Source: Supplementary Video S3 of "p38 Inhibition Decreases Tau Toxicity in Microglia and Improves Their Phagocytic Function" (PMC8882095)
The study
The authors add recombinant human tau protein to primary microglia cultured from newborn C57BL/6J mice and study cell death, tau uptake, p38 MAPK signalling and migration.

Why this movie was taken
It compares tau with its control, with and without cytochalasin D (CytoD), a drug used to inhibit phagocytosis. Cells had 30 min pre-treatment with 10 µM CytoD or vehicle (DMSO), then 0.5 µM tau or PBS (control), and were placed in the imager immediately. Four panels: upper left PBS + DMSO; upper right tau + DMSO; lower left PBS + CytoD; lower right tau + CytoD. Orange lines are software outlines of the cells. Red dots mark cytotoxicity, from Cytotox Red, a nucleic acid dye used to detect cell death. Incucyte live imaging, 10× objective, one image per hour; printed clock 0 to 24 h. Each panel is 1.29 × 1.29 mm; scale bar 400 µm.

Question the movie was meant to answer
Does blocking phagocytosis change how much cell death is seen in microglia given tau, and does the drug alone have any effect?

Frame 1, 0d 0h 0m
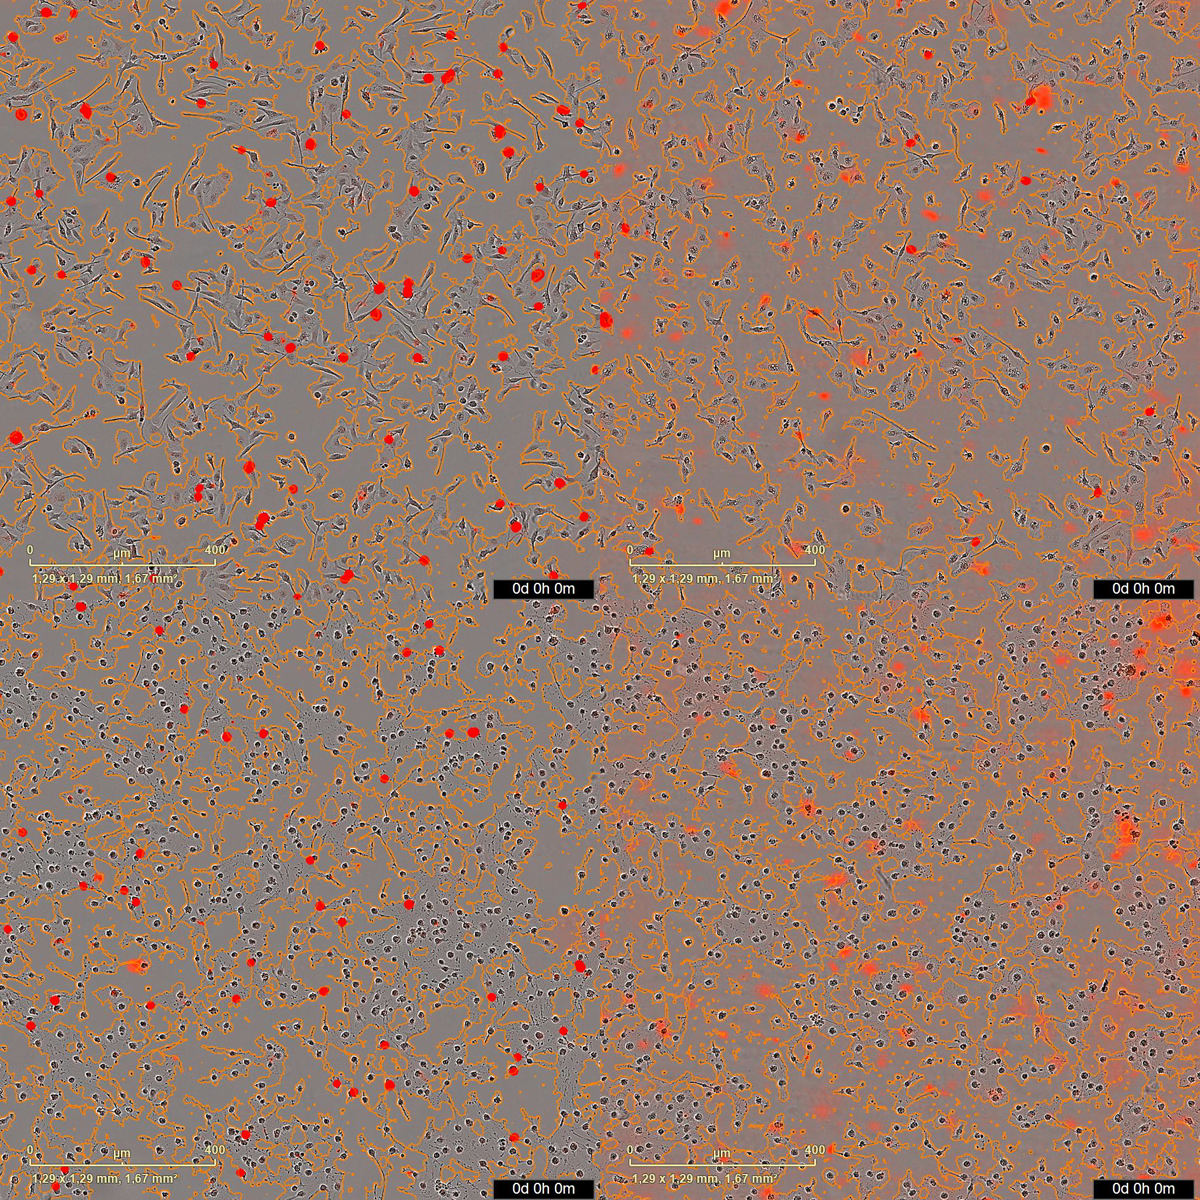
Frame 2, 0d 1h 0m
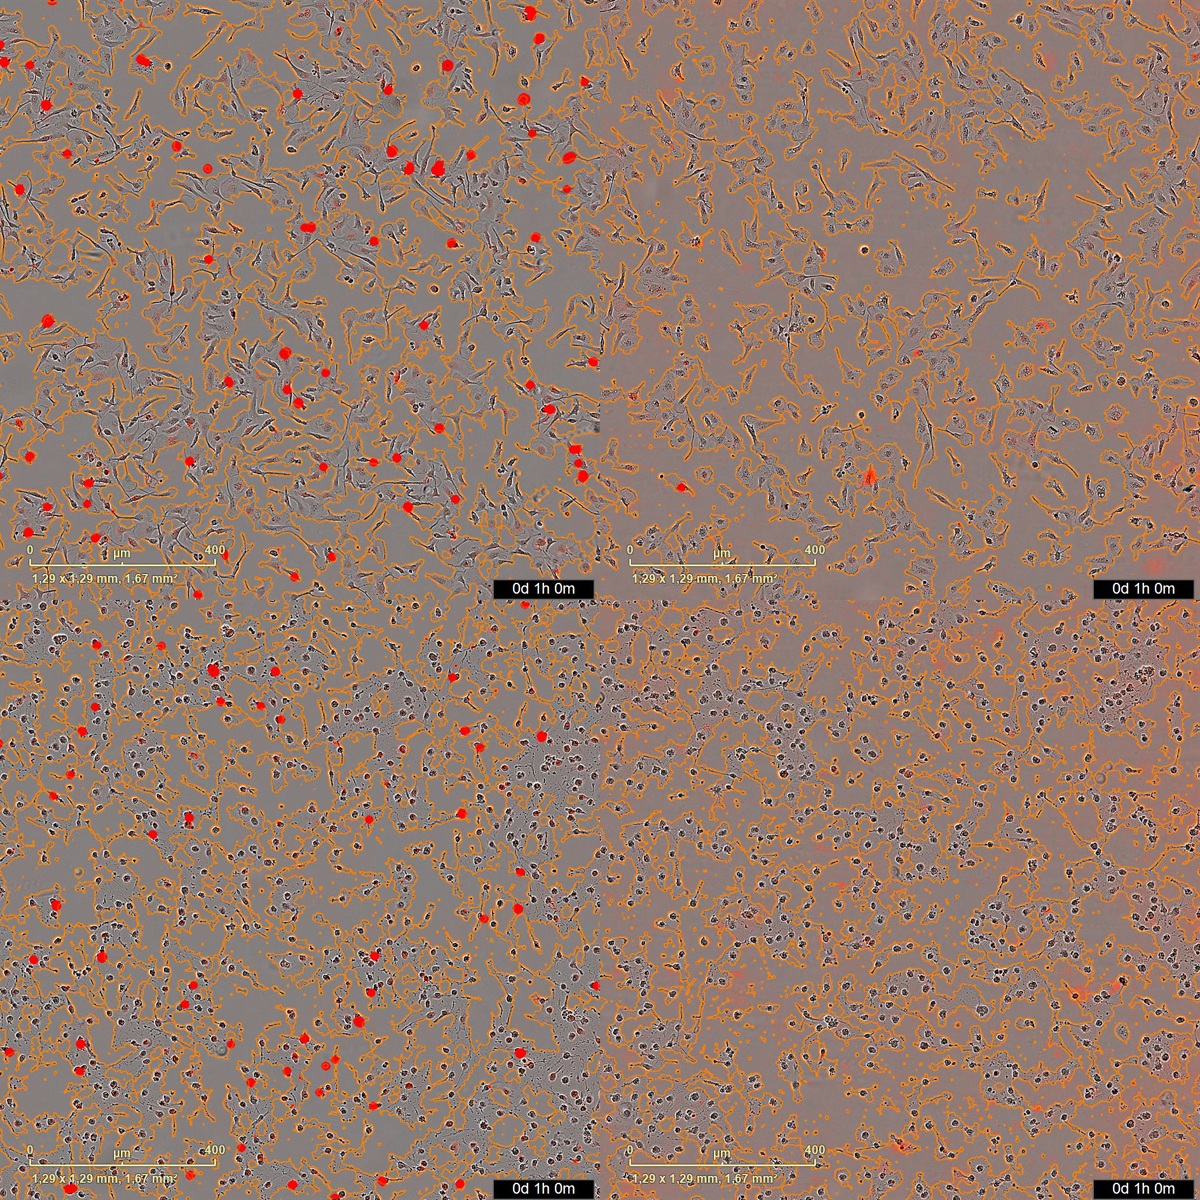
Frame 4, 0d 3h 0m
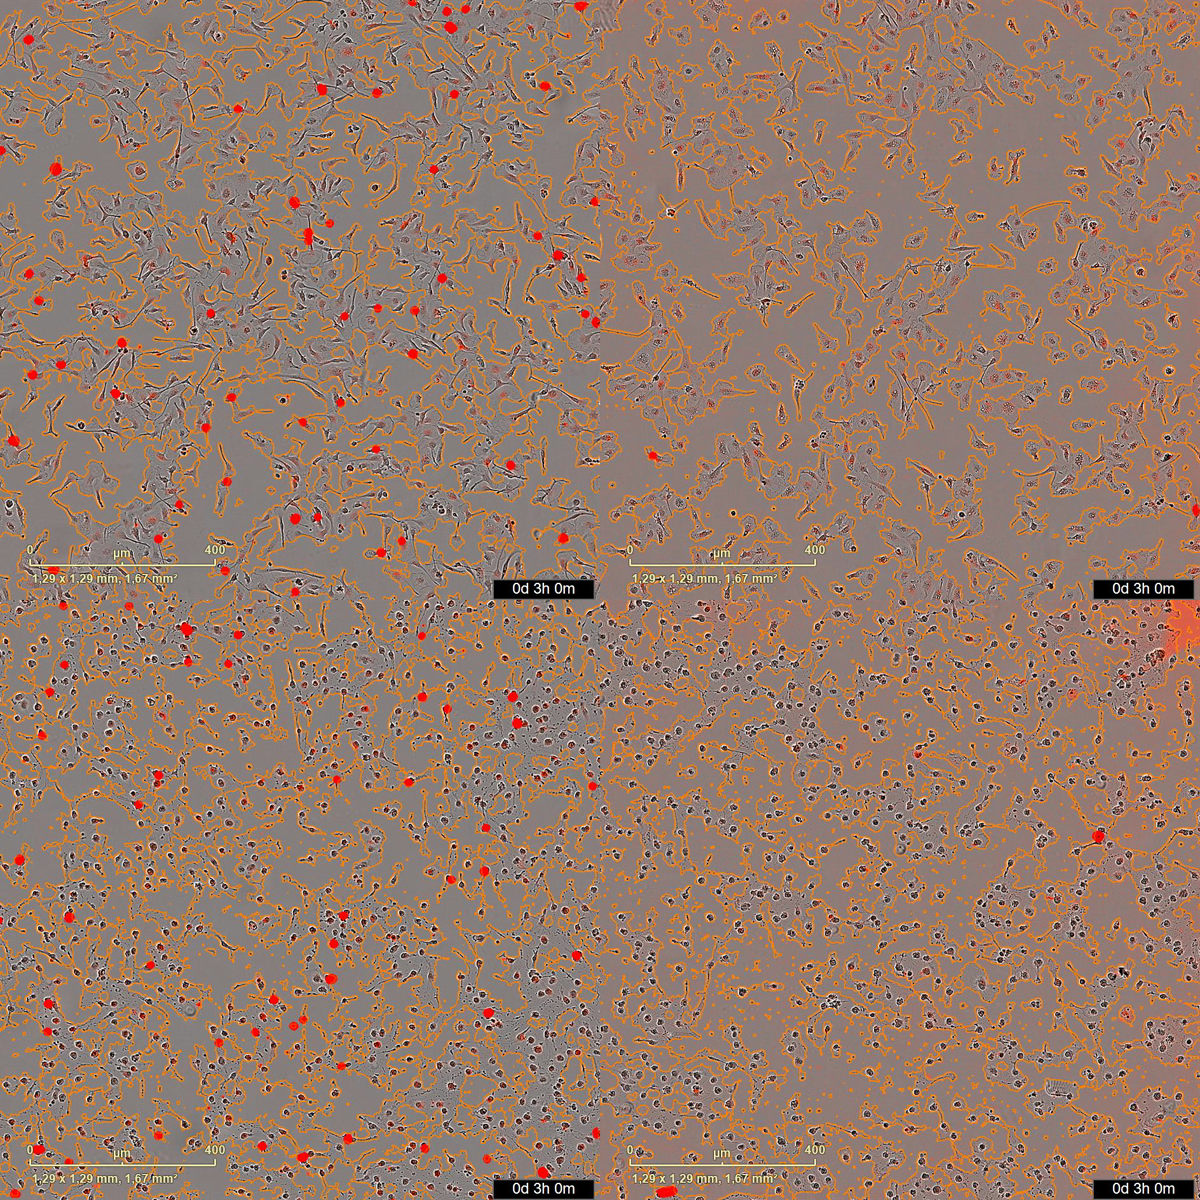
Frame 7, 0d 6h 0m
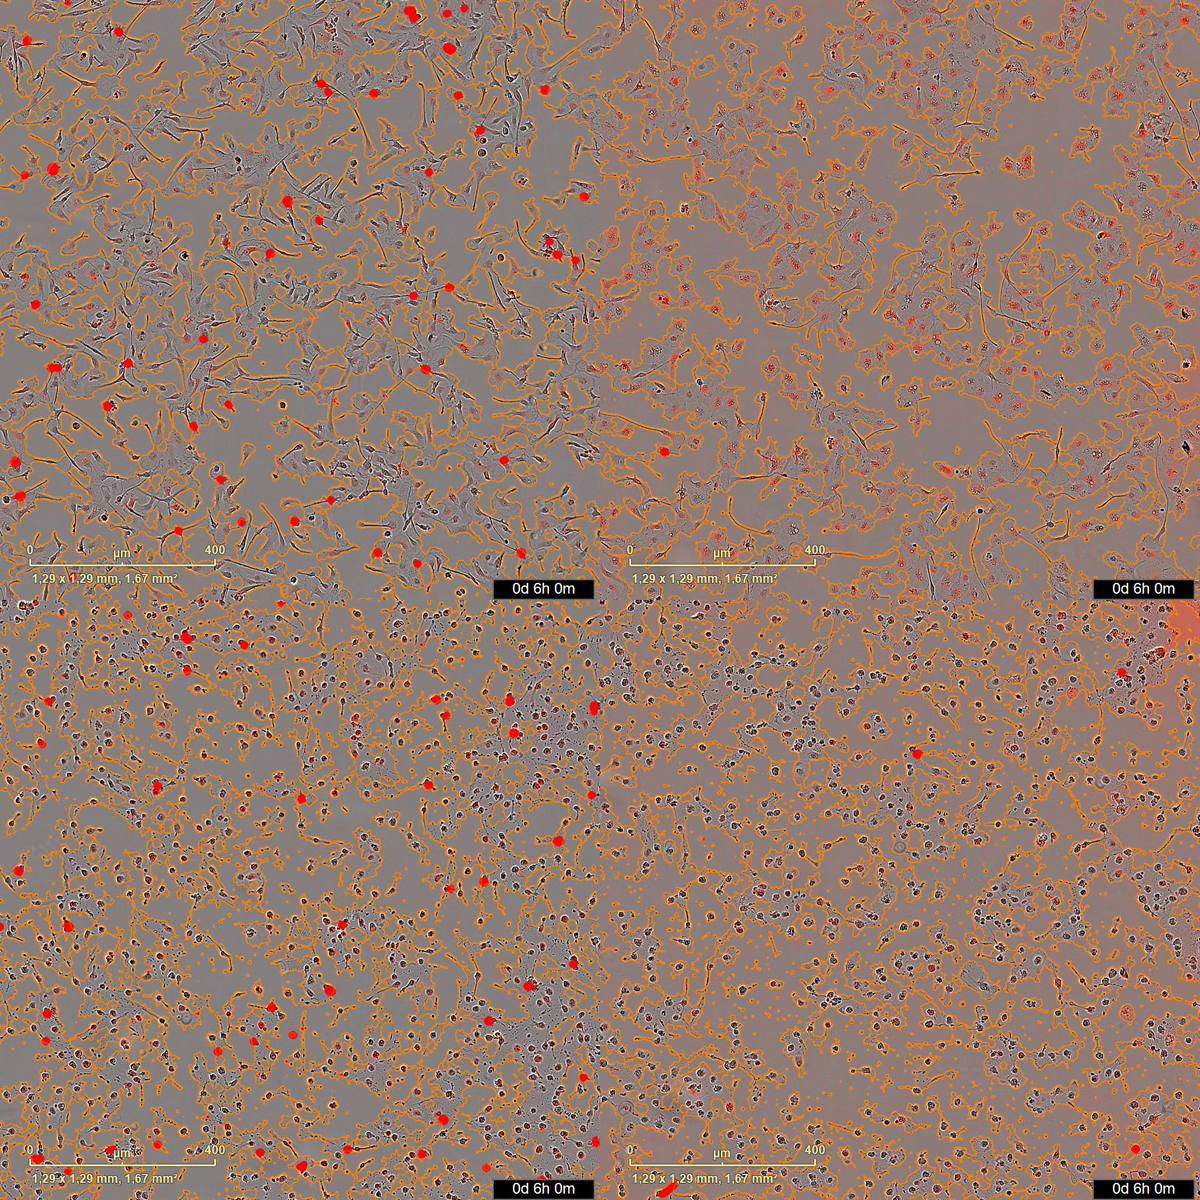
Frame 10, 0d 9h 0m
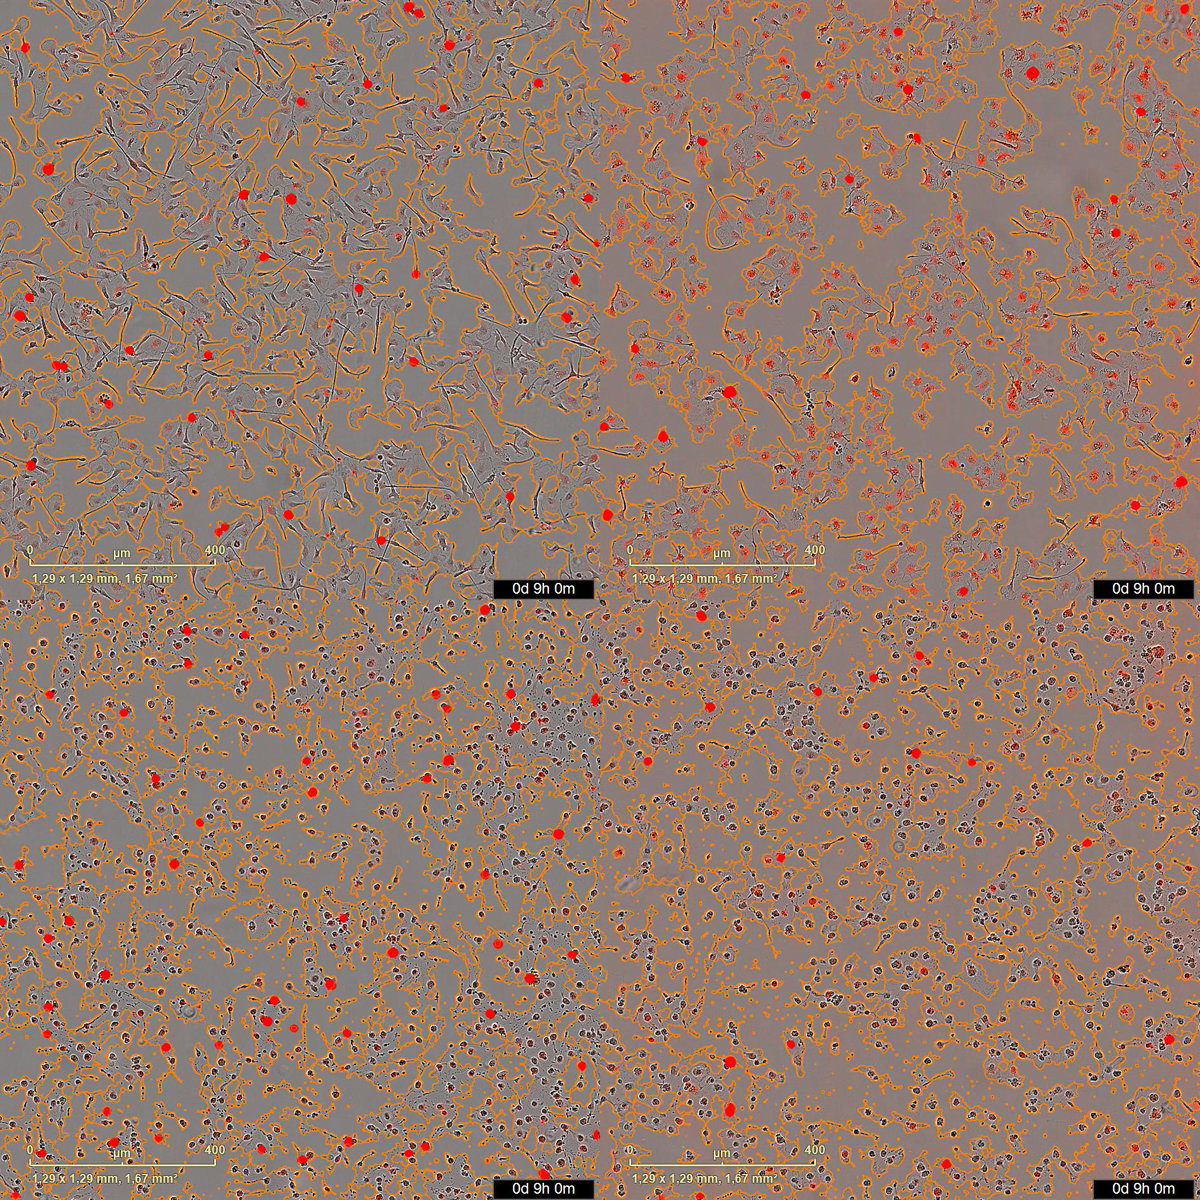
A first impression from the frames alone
Dead-cell marks disappear from vehicle microglia but persist and accumulate when actin is disrupted. Seen: sharp Cytotox Red spots in PBS + DMSO fall from about sixty to just under twenty over 24 h. In PBS + CytoD they start at just over forty and reach the low to mid nineties, with most spots staying on the same rounded cells. Known: microglia engulf dead cells by an actin-dependent route. Inference: part of the CytoD-alone 'toxicity' may be failed clearance of corpses, so spot counts report death minus clearance. If so, the vehicle wells understate cumulative death, including death with tau, and the CytoD wells come closer to a cumulative count. Detachment, field shifts and slow drug toxicity remain alternatives.

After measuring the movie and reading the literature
Dead-cell marks vanish unless actin is blocked
In one filmed well of untreated microglia, dead-cell marks moved and disappeared within hours, while in one well with cytochalasin D they stayed put and were lost two to four times more slowly, so the marks count death minus loss; new marks probably also appeared faster with the drug, and the cause of loss was not tested.

Dead microglia do not stay visible for ever, and here how long they stay depends on whether their neighbours can use actin. What removes them was not tested: hourly images do not resolve uptake, floating cells were not counted, and cytochalasin D stops both phagocytosis and crawling.

In the vehicle field dead-cell marks fall from 63 to 18 in a day; with the drug alone they rise from 44 to 93. Control marks fall in both other movies with this dye. The paper already plots both curves over four replicates in Fig 2I and calls the rise some toxicity of the drug.

What the paper does not report is the fate of single marks. I followed them from 3 to 20 h, where images could be aligned, in one field per condition. Vehicle marks shift 11-13 um an hour, drug marks 1.5 um. Of marks present at 3 h, 1-3 of 53 in vehicle and 12-14 of 49 with the drug are tracked to 20 h. Moving marks break tracks, so I also counted only losses with no other mark nearby: 59 in 272 mark-hours against 22 in 472, a corrected two- to fourfold difference across settings. The red discs are analysis masks, so threshold flicker matters. It does for the smallest marks, lost at similar rates in both wells (22 of 55, 15 of 73); large marks differ clearly (13 of 95, 1 of 263). After loss a red residue stays in place in 10 of 11 drug tracks but in a third of 32 vehicle tracks. A few vehicle marks become granular within spread cells, by eye.

The best reading is that counts report death minus loss and that the drug slows loss. Engulfment is likely, since cultured microglia take up microglial debris, but corpses pushed loose would look similar. The principle that visible death depends on clearance is standard; only this case is new.

The stronger claim, that the toxicity is just failed clearance, is not supported. New marks appear 1.1 to about 3.4 times as often with the drug, depending on how isolated they must be. A two-rate model attributes part to each change, but loss rates drift with time and it overpredicts the drug well in two of three settings. Drug wells are not a cumulative count either, since their marks also fade. Nothing is claimed for tau: in the movies those wells begin almost without marks, unlike the plotted counts.

Pre-labelled corpses imaged every few minutes, a non-actin block, and an endpoint count including floating cells would decide it.

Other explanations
1. CytoD toxicity only (the paper's reading). For: more new marks at r=40 and 60. Against: does not explain fewer losses per mark, nor the vehicle fall. Sole cause 0.1; contributor 0.75.
2. Corpses pushed off or detached by motile neighbours in vehicle. For: steps of 11-13 um/h; about two thirds of losses leave no local residue. Against: some granular remnants in cells, by eye. Main vehicle route 0.35; not tested.
3. Threshold flicker or dimmer marks in vehicle. For: lost marks are the smallest, and the smallest are lost at similar rates in both wells; masks, not intensity, are shown. Against: middle and large marks still differ, 24/122 v 6/136 and 13/95 v 1/263. Part of all losses; as whole cause 0.05.
4. Dye fading or nuclear decay in place. It is how most CytoD marks end (10 of 11 with residue). As cause of the difference 0.05.
5. Broken tracks from moving marks. Vehicle loss falls from 0.35 to 0.17 as link radius grows and the isolated hazard from 0.31 to 0.16, so it inflates the effect. Against as whole cause: raw counts fall too. 0.05.
6. Field shifts: in all wells; Fig 2I averages many fields. 0.02.
Tau wells were not used: movie marks begin near zero with tau (2 at 1 h v 59 in PBS; S4 4 v 39 and S1 5 v 52 at 0 h), while plotted counts begin alike (Figs 1F, 2I, 5E), so display or masking probably differs.

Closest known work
Nearest: PMC7135884 (opened): 'phagocytosis efficiency determines the amount of apoptosis visualized', a two-door model for microglia. Same principle; neurons and newborn cells in tissue, not a viability dye count of microglia.
PMC4881984 (opened): after seizures apoptotic newborn cells accumulate by delayed clearance, not reduced survival. Same logic, other cells and block.
PMC9592609 (opened): cultured primary microglia engulf pHrodo-labelled microglial debris. Shows the ability; no CytoD result or Cytotox count in the passages read.
PMC6571464 (opened): macrophages in closed culture consume their own dead; beads and lipids, no live-dye count in the passages read.
PMC6396166 (search listing only): macrophages engulf apoptotic and necrotic thymocytes.
Left as new: a per-mark measurement, in one well each, that CytoD slows loss of Cytotox marks in a microglia-only culture. Searches in checks listed no paper doing this; few hits each, titles and openings only, so weak evidence of absence.

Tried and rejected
Unlimited phase correlation and unsmoothed correlation misaligned several steps; their cohort numbers are discarded. 0-3 and 20-24 h were not tracked. Mask area did not shrink before loss in either well; the discs are enlarged masks, so this cannot exclude fading. 'Births equal in both wells', suggested by raw tracks (51-129 v 78-86), is not supported by isolation-corrected counts at r=40 and 60. A pure size or brightness explanation was tested and fails for middle and large marks but holds for the smallest. Constant loss rates were tested and fail. Tau wells rejected for lifetimes: few initial marks, noisy tracks and apparent masking differences.

